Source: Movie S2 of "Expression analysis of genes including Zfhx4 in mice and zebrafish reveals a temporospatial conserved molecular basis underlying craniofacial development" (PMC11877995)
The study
The authors compare gene expression in mouse and zebrafish embryos during craniofacial development, test the gene Zfhx4/zfhx4 in both, and follow cranial neural crest cells in living zebrafish.

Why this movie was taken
It is part of the lineage tracing in sox10:Dendra2 transgenic zebrafish, with no gene knockdown mentioned. Dendra2 marks sox10-expressing cells, including cranial neural crest. It is green until 405 nm light converts it irreversibly to red, shown here as magenta. At the 15-somite stage, the region the authors call the prospective anterior maxillary prominence was converted on the left side only. Magenta therefore marks converted cells and their descendants; green marks unconverted sox10:Dendra2 cells. The faint grey is probably transmitted light (not stated). Single panel, lateral view of an anaesthetised embryo in agarose, confocal microscope, 45 frames from the 15- to the 30-somite stage (about 24 h after fertilization). Frame interval and scale are not given. A companion movie converts the prospective frontonasal region in the same view; identification here rests on the supplied caption.

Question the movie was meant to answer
Where do the labelled cells go, if anywhere, between these two stages, and by what route?

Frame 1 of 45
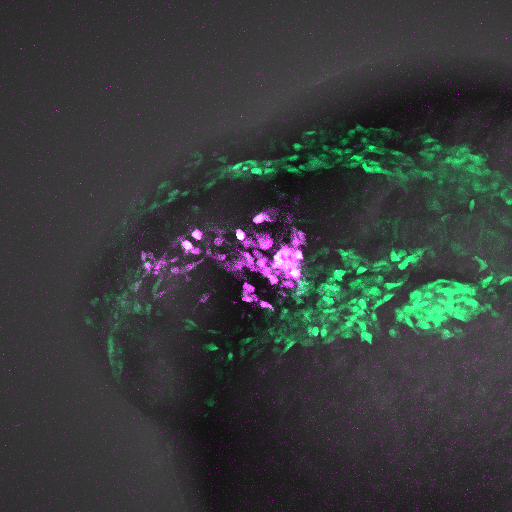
Cranial neural crest cells leave the dorsal neural tube, become mesenchymal and migrate in streams around the eye and into the pharyngeal arches, where, as known from other work, they build much of the facial skeleton along with neurons, glia and pigment cells. Migration is generally steered by contact between crest cells, guidance cues and surrounding tissue. Here sox10-driven Dendra2 marks the population, and conversion on the left side gives one group a lasting tag, although dilution by division and newly made unconverted protein will weaken the contrast.

At the 15-somite stage the crest is already dispersed. The converted cells form a dense group on the flank of the brain, above and behind the larger rounded swelling that is probably the left eye. Looser, partly elongated cells arch forward over a smaller lobe of brain wall above the eye, so some had probably moved that way before filming. Their rear edge abuts unconverted mesenchyme, probably the first-arch stream, from which sparse cells extend along the eye's upper and rear rim; a compact cluster farther back, across a gap, is probably second-arch crest. The sox10 band along the far edge of the head is probably largely right-side crest seen across the neural tube, so the view is dorsolateral and "dorsal" partly means toward the midline.

The test is whether the tagged prospective anterior maxillary cells stay above and behind the eye, advance over it or round its margin, or join the arch. One frame shows position, not direction.

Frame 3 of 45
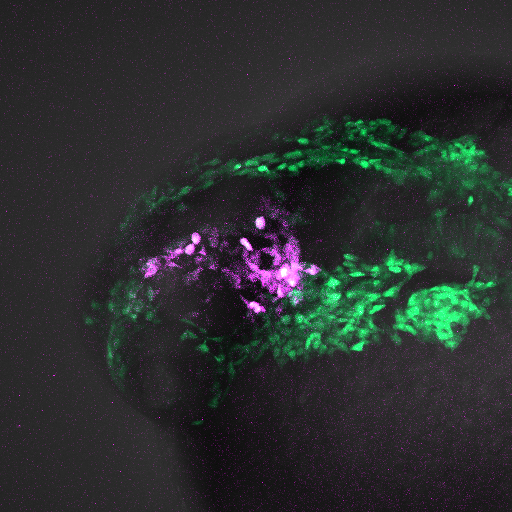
The converted crest cells are rearranging locally, with no net advance yet. Within the dense group above and behind the eye, cells shift and change shape: by frame 3 they surround a small unlabelled gap, and one tagged cell projects from the rear edge into the neighbouring first-arch mesenchyme. This fits motile mesenchyme continually exchanging contacts, though the gap may hold sox10-negative cells or cells outside the imaged depth. Cells in the forward strand above the eye also reshuffle, but its front stays almost where it was, so a forward route remains untested. The single rearward cell does not establish a direction.

The unconverted crest shows clearer progress. Sparse leading cells along the eye's upper and rear rim spread downward, most noticeably between frames 1 and 2, and the first arch's lower border descends too, consistent with continued migration of the ventral stream. The probable first- and second-arch populations remain separated by their gap, as expected if surrounding tissue and repulsive cues keep the streams apart, although neither is tested here.

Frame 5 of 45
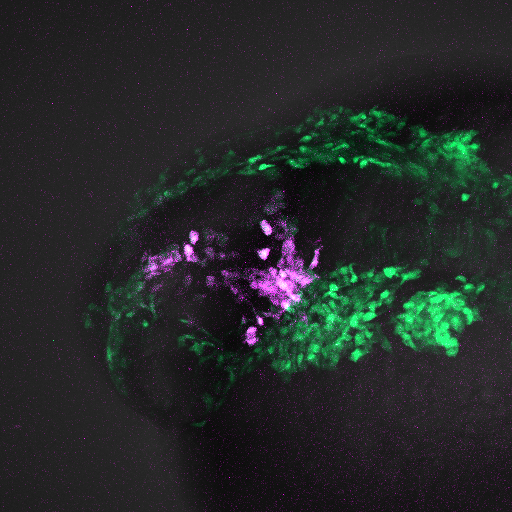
Some converted crest cells now take a downward course behind the eye, the first directional movement in the tagged group. The lowest ones descend step by step along the border between the eye and the unconverted first-arch mesenchyme, with a smaller cell strung out behind them. They move about three times farther than the neighbouring arch crest, so tissue drift alone is an unlikely cause. Probably these motile cells follow the channel between eye and arch, but few have moved and the rest could stay put.

The main group has closed the small gap seen earlier and packed more tightly against the first-arch crest; one bright cell slid back toward that gap, elongated and then rounded. The cell projecting rearward, if I have followed the same one, now stretches dorsally, which weakens the idea of entry into the arch. The forward strand above the eye reshuffles while its front stays in place, so the labelled cells are not behaving as one stream.

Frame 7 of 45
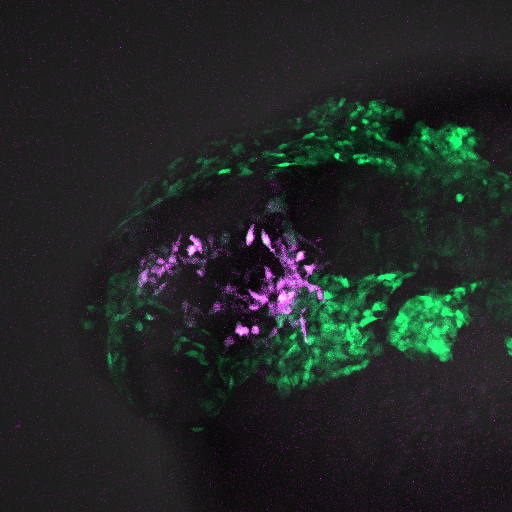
The converted crest cells are loosening from a compact group into an open network, with cells stretching several ways instead of leaving as one stream. In frame 6 the group narrows and sends out projections. By frame 7 slender cells radiate from it, and one long, thin cell overlies the first-arch crest. That reopens the possibility of entry into the arch, which I had thought weakened, although the cell may lie above or below its neighbours. Such spreading probably reflects protrusive activity and weaker cohesion, with contact repulsion one possible cause.

The lowest tagged cells have stopped descending and shifted slightly forward at the eye's upper rear rim, with a fainter cell just ahead of them. Perhaps they are turning to follow the eye margin. Above, two bright cells become spindle-shaped without a shared advance. The forward strand above the eye now reaches slightly farther forward and down, its first hint of progress.

The unconverted first-arch crest continues to expand ventrally, and its gap from the second-arch crest persists.

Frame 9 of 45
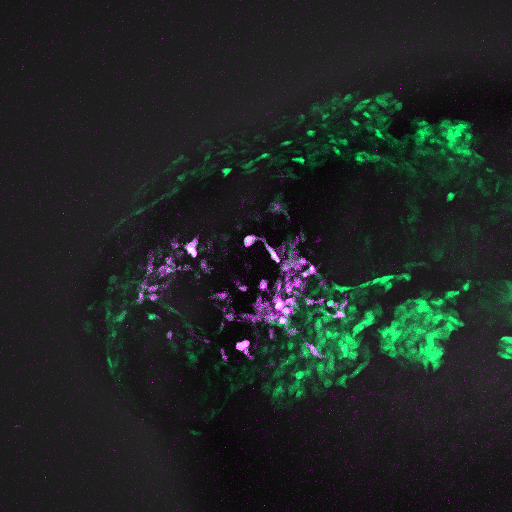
Individual converted crest cells now spread into the territory of the first arch, while most of the tagged group stays above and behind the eye. The slender cell seen earlier shortens and moves ventrally and slightly rearward over both intervals, about twice as far as the arch's lower border descends. A second cell, probably from the rear edge of the group, appears among the unconverted crest in frame 8 and stays there. This strengthens the case for dispersal toward the arch, though the cells may lie at a different depth.

The lowest bright cells resume their descent and can no longer be told apart, so their earlier halt was temporary. The front of the strand above the eye also turns downward, toward the eye's upper front rim, instead of advancing, so tagged cells are extending ventrally at both the front and the rear of the eye. Above, the two spindle cells meet and remain linked by a thin process; because they began apart, this is probably contact, not division.

The dorsal edge of the arch crest draws into a taut-looking strand, perhaps as trailing cells thin out. The arch populations remain separate.

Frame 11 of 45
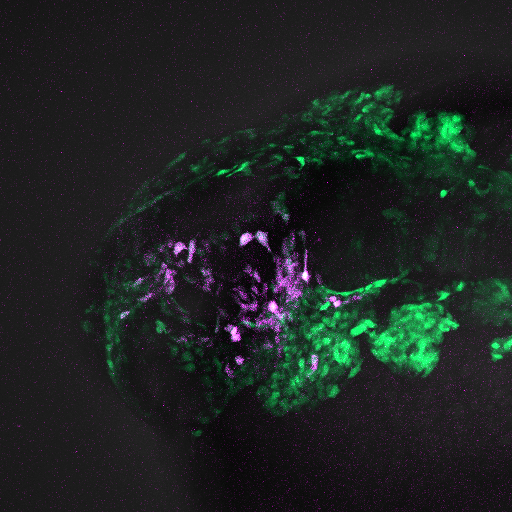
The converted crest above the eye now advances forward and ventrally: the strand's leading cells move step by step in both intervals until one reaches the edge of the sparse unconverted crest at the eye's upper front rim. The head outline barely moves, so this is probably active migration, and it updates my earlier reading that the front was only turning downward.

Behind the eye, the remaining group thins into a dorsoventral column, while slender tagged cells fan out from it over the brain flank above the eye. One teardrop-shaped cell keeps its body nearly still but shows a long dorsal process, perhaps a retraction fibre or exploratory protrusion. The lowest bright cells separate, one moving up and forward and another ventrally, so they share no steady descent.

In first-arch territory, one tagged cell continues ventrally, but others align rearward beneath the arch's dorsal strand. The two spindle cells draw together, supporting contact rather than division. The gap between the arches narrows locally, with no clear mixing.

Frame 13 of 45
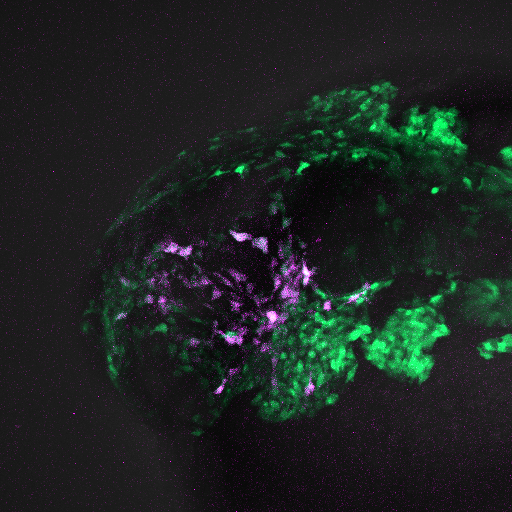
The converted crest cells are dispersing along several separate paths, and the first-arch route gains support. The tagged cell inside the arch moves ventrally in both intervals, two to four times farther than the arch's lower border, and ends with a thin dorsal tail, as expected of a migrating cell. A slender second cell now lies along the arch's front part, though either could be at a different depth.

Beneath the arch's dorsal strand, two adjacent tagged cells part: one stays compact while the other moves rearward, elongates and sends out branches along the strand, which probably serves as a substrate. The lowest tagged cell moves ventrally and forward along the eye's rear rim as a spindle.

The teardrop cell loses its long process and its body shifts dorsally, slightly favouring an exploratory protrusion over a retraction fibre.

Behind the eye, the column loosens as tagged cells spread more evenly over the brain flank above the eye. The foremost cell barely advances, so the forward movement noted earlier has slowed, although a bright pair higher up edges forward.

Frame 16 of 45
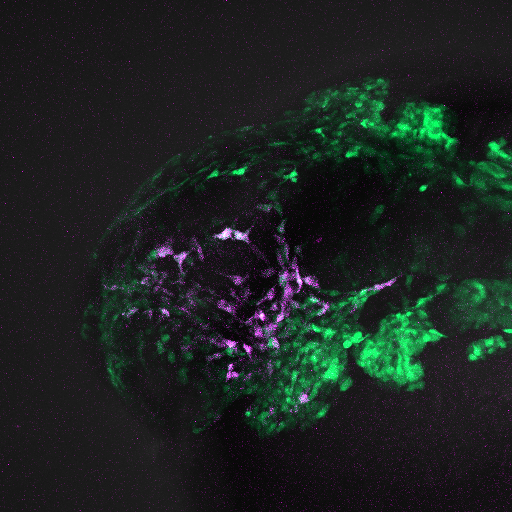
The tagged crest that entered first-arch territory now moves much as the arch does. Its compact cell loses the thin tail, rounds up and descends little farther than the arch border, so active migration has probably given way to integration, although shared depth is unproven. Fainter tagged signal also appears near the arch's lower front.

Another tagged cell keeps moving rearward along the arch's dorsal strand. It reaches the tip and stretches into a long spindle, supporting the strand as its track, with no entry into the second arch.

At the eye's rear rim, the lowest spindle pauses and its ventral end then disappears, leaving a branched cell where its upper end lay. This is probably retraction, so its forward route is not sustained.

The teardrop cell gives way to two neighbouring cells, by division or by separation from a hidden neighbour. Behind the eye, the column narrows into a chain. Over the brain above the eye, the paired spindle cells advance forward together, about three times farther than most of the nearby unconverted crest, suggesting active migration; the foremost tagged cells make no clear collective advance.

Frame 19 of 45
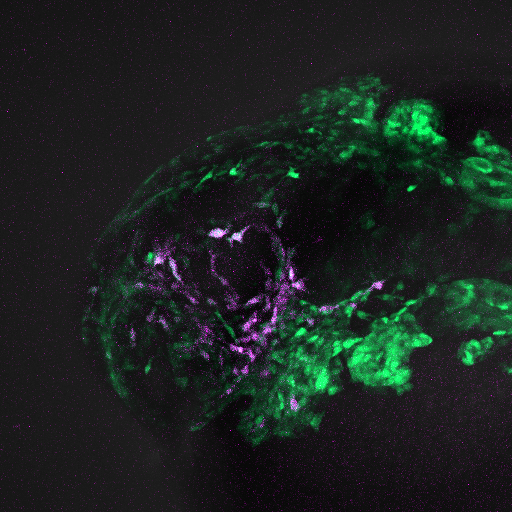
The converted crest cells are arranging themselves around the eye's margins, with descending routes both in front and behind. In front, small tagged cells step ventrally onto the upper front of the eye throughout the interval while the head outline stays put, so active migration is likely. Behind the eye, the branched cell extends a thin ventral process, and by frame 19 short tagged spindles line up ventrally and forward between the eye's rear rim and the front edge of the first arch. My conclusion that this route is not sustained was therefore premature; cells probably advance by repeated extension and retraction.

Above, the rear cell of the bright pair reaches backward, then shortens. Faint, elongated tagged cells now link it with the chain behind the eye in an arc around a rounded, sox10-negative lobe above the eye, probably midbrain, perhaps following a tissue boundary.

Rearward migration along the arch's dorsal strand has stopped: the leading cell rounds and shifts forward about as much as the neighbouring arches, consistent with tissue movement carrying it. A second tagged cell elongates along the strand's base.

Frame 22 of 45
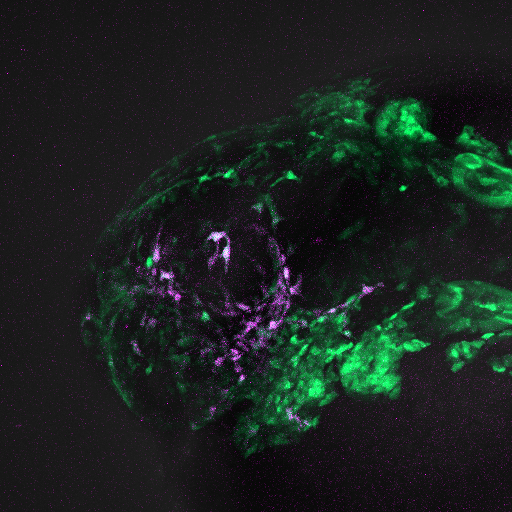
The converted crest behind the eye advances again along the front edge of the first arch, strengthening the case for this ventral, forward route. What is probably one leading cell moves farther ahead along the eye's lower rear rim in frames 20 and 21, then slows, while the denser tagged group stays near the upper rear of the eye and shortens into smaller cells. This fits bouts of migration by individuals more than a steady stream.

The cell inside the arch corrects my view that it had settled: from a compact shape it branches by frame 21, then stretches ventrally and rearward toward the arch border. It is probably exploring or spreading, though division is possible.

Above, the rear cell of the bright pair withdraws its backward process and elongates ventrally, while its partner barely moves; a thin bridge joins them by frame 22. Tagged cells now outline more of the rounded, sox10-negative lobe above the eye, supporting a tissue boundary as guide. At the upper front of the eye, cells continue ventrally.

The dorsal-strand cell sends a short rearward process, but its body drifts forward with the arches.

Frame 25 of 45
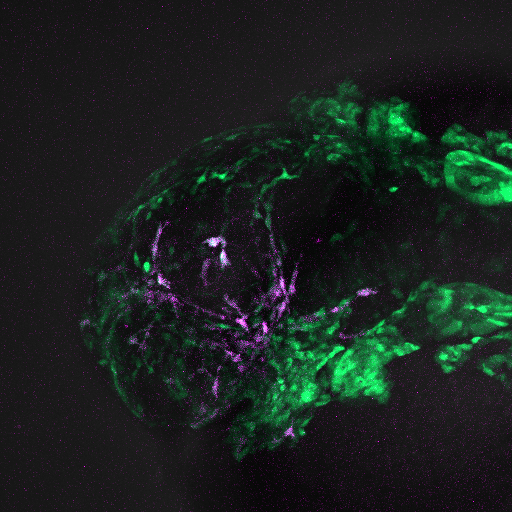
Crest at the first arch's rear edge bridges the gap between the arches, modifying my view that the two stay separate. A tagged cell reaches down from the first arch's dorsal strand in frame 23, then stretches rearward and by frame 25 lies as a thin spindle along the second arch's upper border. It is probably using that arch's surface as a track; contact at the same depth is unproven, and nothing shows it mixing in. On the dorsal strand, the leading cell withdraws its rearward process and holds its place while the arches drift forward, and the second tagged cell rounds and stretches along the strand behind it.

The arch's ventral tagged cell shortens again near the lower border, so its stretching was a migratory cycle.

Tagged cells in front now nearly join those behind, forming a line between the eye and the rounded, sox10-negative lobe above it, while unconverted crest forms a strand down the lobe's rear side to meet them. The two populations thus outline one structure, probably the left half of the midbrain, with the strand probably marking the midbrain-hindbrain boundary. Farther ventrally, a tagged spindle lies ahead of the main group at the eye's rear rim, consistent with continued advance along the first arch's front edge.

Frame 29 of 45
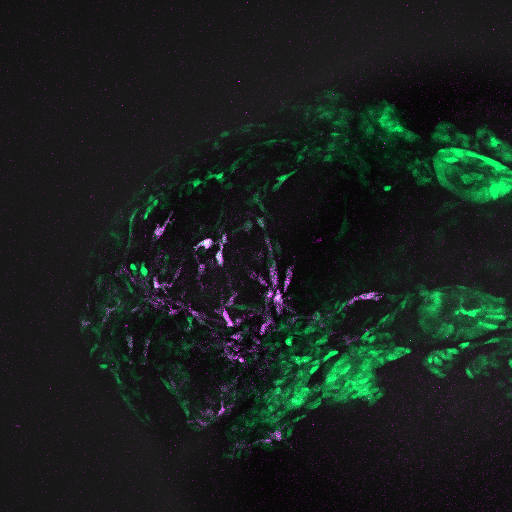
Converted crest is accumulating at the ventral end of the route in front of the first arch, at the eye's lower rear rim. The leading spindle descends stepwise through frame 27, farther than the arch border, and joins tagged signal already there, so individuals probably migrate in and settle, though its outline then becomes hard to follow.

At the arch's rear, two tagged cells come together on the dorsal strand. The leading cell extends a thin process toward more posterior crest and holds its place while the arches drift forward. The second cell, separate behind it in frames 24-28, elongates and crawls rearward along the strand until the two form one long body in frame 29. This is active movement against the tissue drift, probably with the strand as a track. The bridging cell shortens, stretches again and fades, perhaps leaving the imaged depth; entry into the second arch remains unproven.

The bright pair barely advances. The tagged line below it persists between the probable midbrain and the eye, so this boundary seems to be a lasting path or resting place for these cells.

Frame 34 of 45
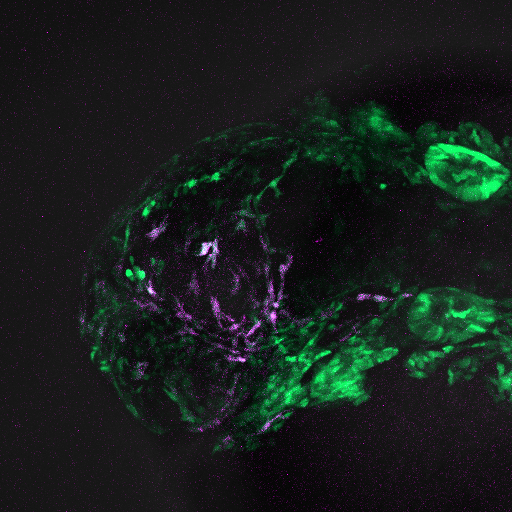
The two converted cells at the arch's rear edge, now in contact, keep moving rearward toward what is probably the left otic vesicle. They send out a beaded rearward process in frame 30, shorten through frames 32-33, then by frame 34 show as two lobes with a thin process ahead that reaches the vesicle. Their trailing end moves rearward until about frame 31 and then holds, while vesicle and arches drift forward. Migration relative to the tissue is therefore real, but the vesicle's own forward drift closes part of the distance. Below them, slender tagged signal persists along the gap between the arches, so the bridging cell has probably not simply left the imaged depth; mixing into the second arch remains unproven.

The clumps between the probable midbrain and eye loosen into spindles along that boundary, and the radiating cells behind them align into a dorsoventral chain, as if the tissue edge now orients them. Over the front of the eye, two slender tagged cells draw together and descend, mostly between frames 31 and 32, while a thin tagged arc lines the eye's lower rear rim. The bright pair becomes one compact cluster. The arch's ventral cell lengthens again without descending, so its migratory cycling brings no further ventral progress here.

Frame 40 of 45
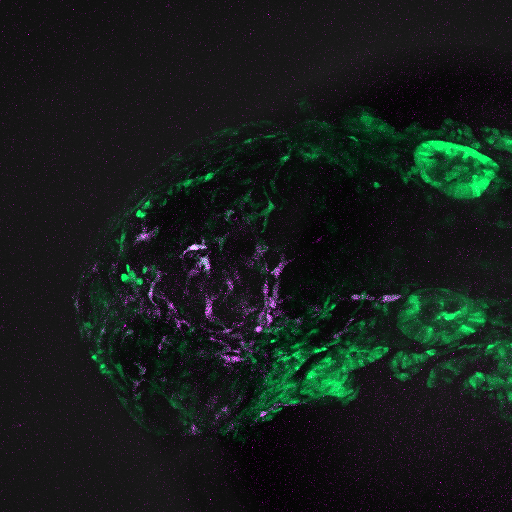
The two converted cells at the probable otic vesicle part again. Their lobed body splits into clearly separate leading and trailing cells by frame 35. They had come together on the strand as separate cells, so this is probably the end of a contact and not a division. The leading cell makes its last clear advance by frame 35, its tip meeting the vesicle, while the trailing cell stays behind. The leader then shortens against the vesicle and shows little further advance relative to it, so the vesicle may act as a barrier or stopping point. Below, a tagged spindle persists in the gap between the arches without clear entry into the second.

The bright dorsal cluster reopens from about frame 37 into an arched cell above a branched one, so the earlier merging was only contact. At the front of the probable midbrain-eye boundary, tagged cells lengthen into a nearly continuous strand, probably aligned end to end. Along the eye's lower rear rim, the thin tagged arc gives way to small clumps, consistent with cells settling there, though dimming makes individuals hard to trace.

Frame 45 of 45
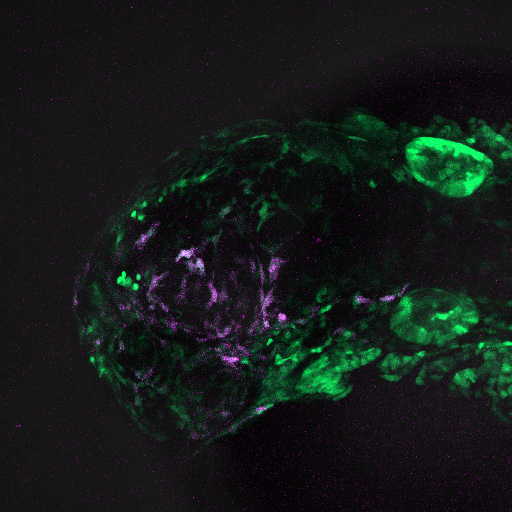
The converted crest keeps exploring but hardly redistributes, as though most cells have reached the tissue borders they will occupy at the end of the movie. The rear cell of the pair at the probable otic vesicle sends out a thin process by frame 43 that curves dorsally along the vesicle's edge and persists. I called the vesicle a possible stopping point, but it may instead redirect the cell. Both bodies hold their place while the vesicle drifts slightly forward. The spindle between the arches fades and shortens, leaving second-arch entry unproven.

At the foot of the chain behind the eye, one tagged cell rounds up and separates rearward from frame 43, probably a late emigrant, though rounding before division is possible. The first arch's ventral border draws into a thin forward strand with a tagged cell along it.

Tagged cells therefore end mostly along the probable midbrain-eye boundary and around the eye, with a few in first-arch territory or farther back: dispersal along several routes, not one stream.

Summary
Cranial crest cells disperse as motile mesenchyme, extending, retracting and contacting neighbours along tissue surfaces. The frame interval is not given; if standard staging at 28.5 °C applies, it is roughly 10 min. In frames 1-5 the converted group lies compactly on the brain flank above and behind the eye, reaching forward above it, then starts down the eye-arch border. It loosens in frames 6-13: some cells reach the eye's upper front rim and a few enter first-arch territory. Through frame 29 others descend onto the front of the eye and, in bouts, between its rear rim and the first arch. Two separate cells meet on the arch's dorsal strand by frame 29 and reach the probable otic vesicle by frames 34-35. Redistribution then slows, with most tagged signal around the probable midbrain and along its boundary with the eye.

The view is dorsolateral throughout. The far sox10 band is probably largely right-side crest, which later shows its own arches and otic vesicle, so "dorsal" and "ventral" partly mean toward and away from the midline. Left and right arches move away from the midline in opposite directions while both shift forward. That is spreading on both sides, which rolling of the embryo alone would not produce.

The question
The labelled cells do move, by several routes. Some spread forward above the eye and down onto its front (frames 9-19, 29-34). Others pass behind it, between its rear rim and the first arch's front edge (frames 5-29), probably the maxillary-side route; in other work, crest passing inferior to the eye into the first arch gives the maxillary prominences (PMC7774891). Many stay around the probable midbrain, at its boundary with the eye and in the chain behind (frames 29-45). A few enter first-arch territory (frames 9-16), and two reach the probable otic vesicle (frames 34-45). Thin tagged cells also extend toward the otic vesicle in the dorsal companion movie, so that side route recurs.

The movie answers partly. Dispersal and the main routes are clear, but depth, dimming and the oblique view obscure individual endpoints. It cannot show which tagged cells were true maxillary precursors or whether they form upper-jaw skeleton. Some may be eye mesenchyme: in other work, crest clustered beside the midbrain above the eye later crosses the eye's dorsal rim to its outer side (PMC7323998).

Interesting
1. The bright branched pair probably keeps making Dendra2. Compared with equally bright tagged cells, its unconverted-to-converted signal is similar at frame 1 (about 0.6 against 0.5) but higher from frame 16 (about 0.8 against 0.55). Incomplete conversion alone would not explain that divergence. Late-migrating eye crest regains unconverted reporter after conversion whereas early eye crest does not (PMC7323998); pigment or glial precursors are alternatives. Confidence is moderate for the signal, low for identity. Tracking to 48 h with pitx2, mitfa and foxd3 reporters would test it.

2. The two rearward cells follow the arch's upper strand to the probable otic vesicle, and one process curves along its edge. They may be glial or pigment precursors using a nerve or epithelium as a track. Movement against the forward drift of the arches is fairly certain, although the vesicle's drift closes part of the gap; identity is not known. Nerve and basement-membrane labels, or ablation of the track, would test it.

3. Small, round, very bright unconverted bodies appear at the front of the head from about frame 16, one at first and about six by frame 40. Similar bodies lie on both sides in the dorsal companion movie, so persistent, reproducible cells are more likely than random debris. They could be sensory or other neural precursors with high sox10; phagocytes holding Dendra2 remain possible. Confidence is low. Olfactory and mpeg1 reporters plus cell-death staining would distinguish these.

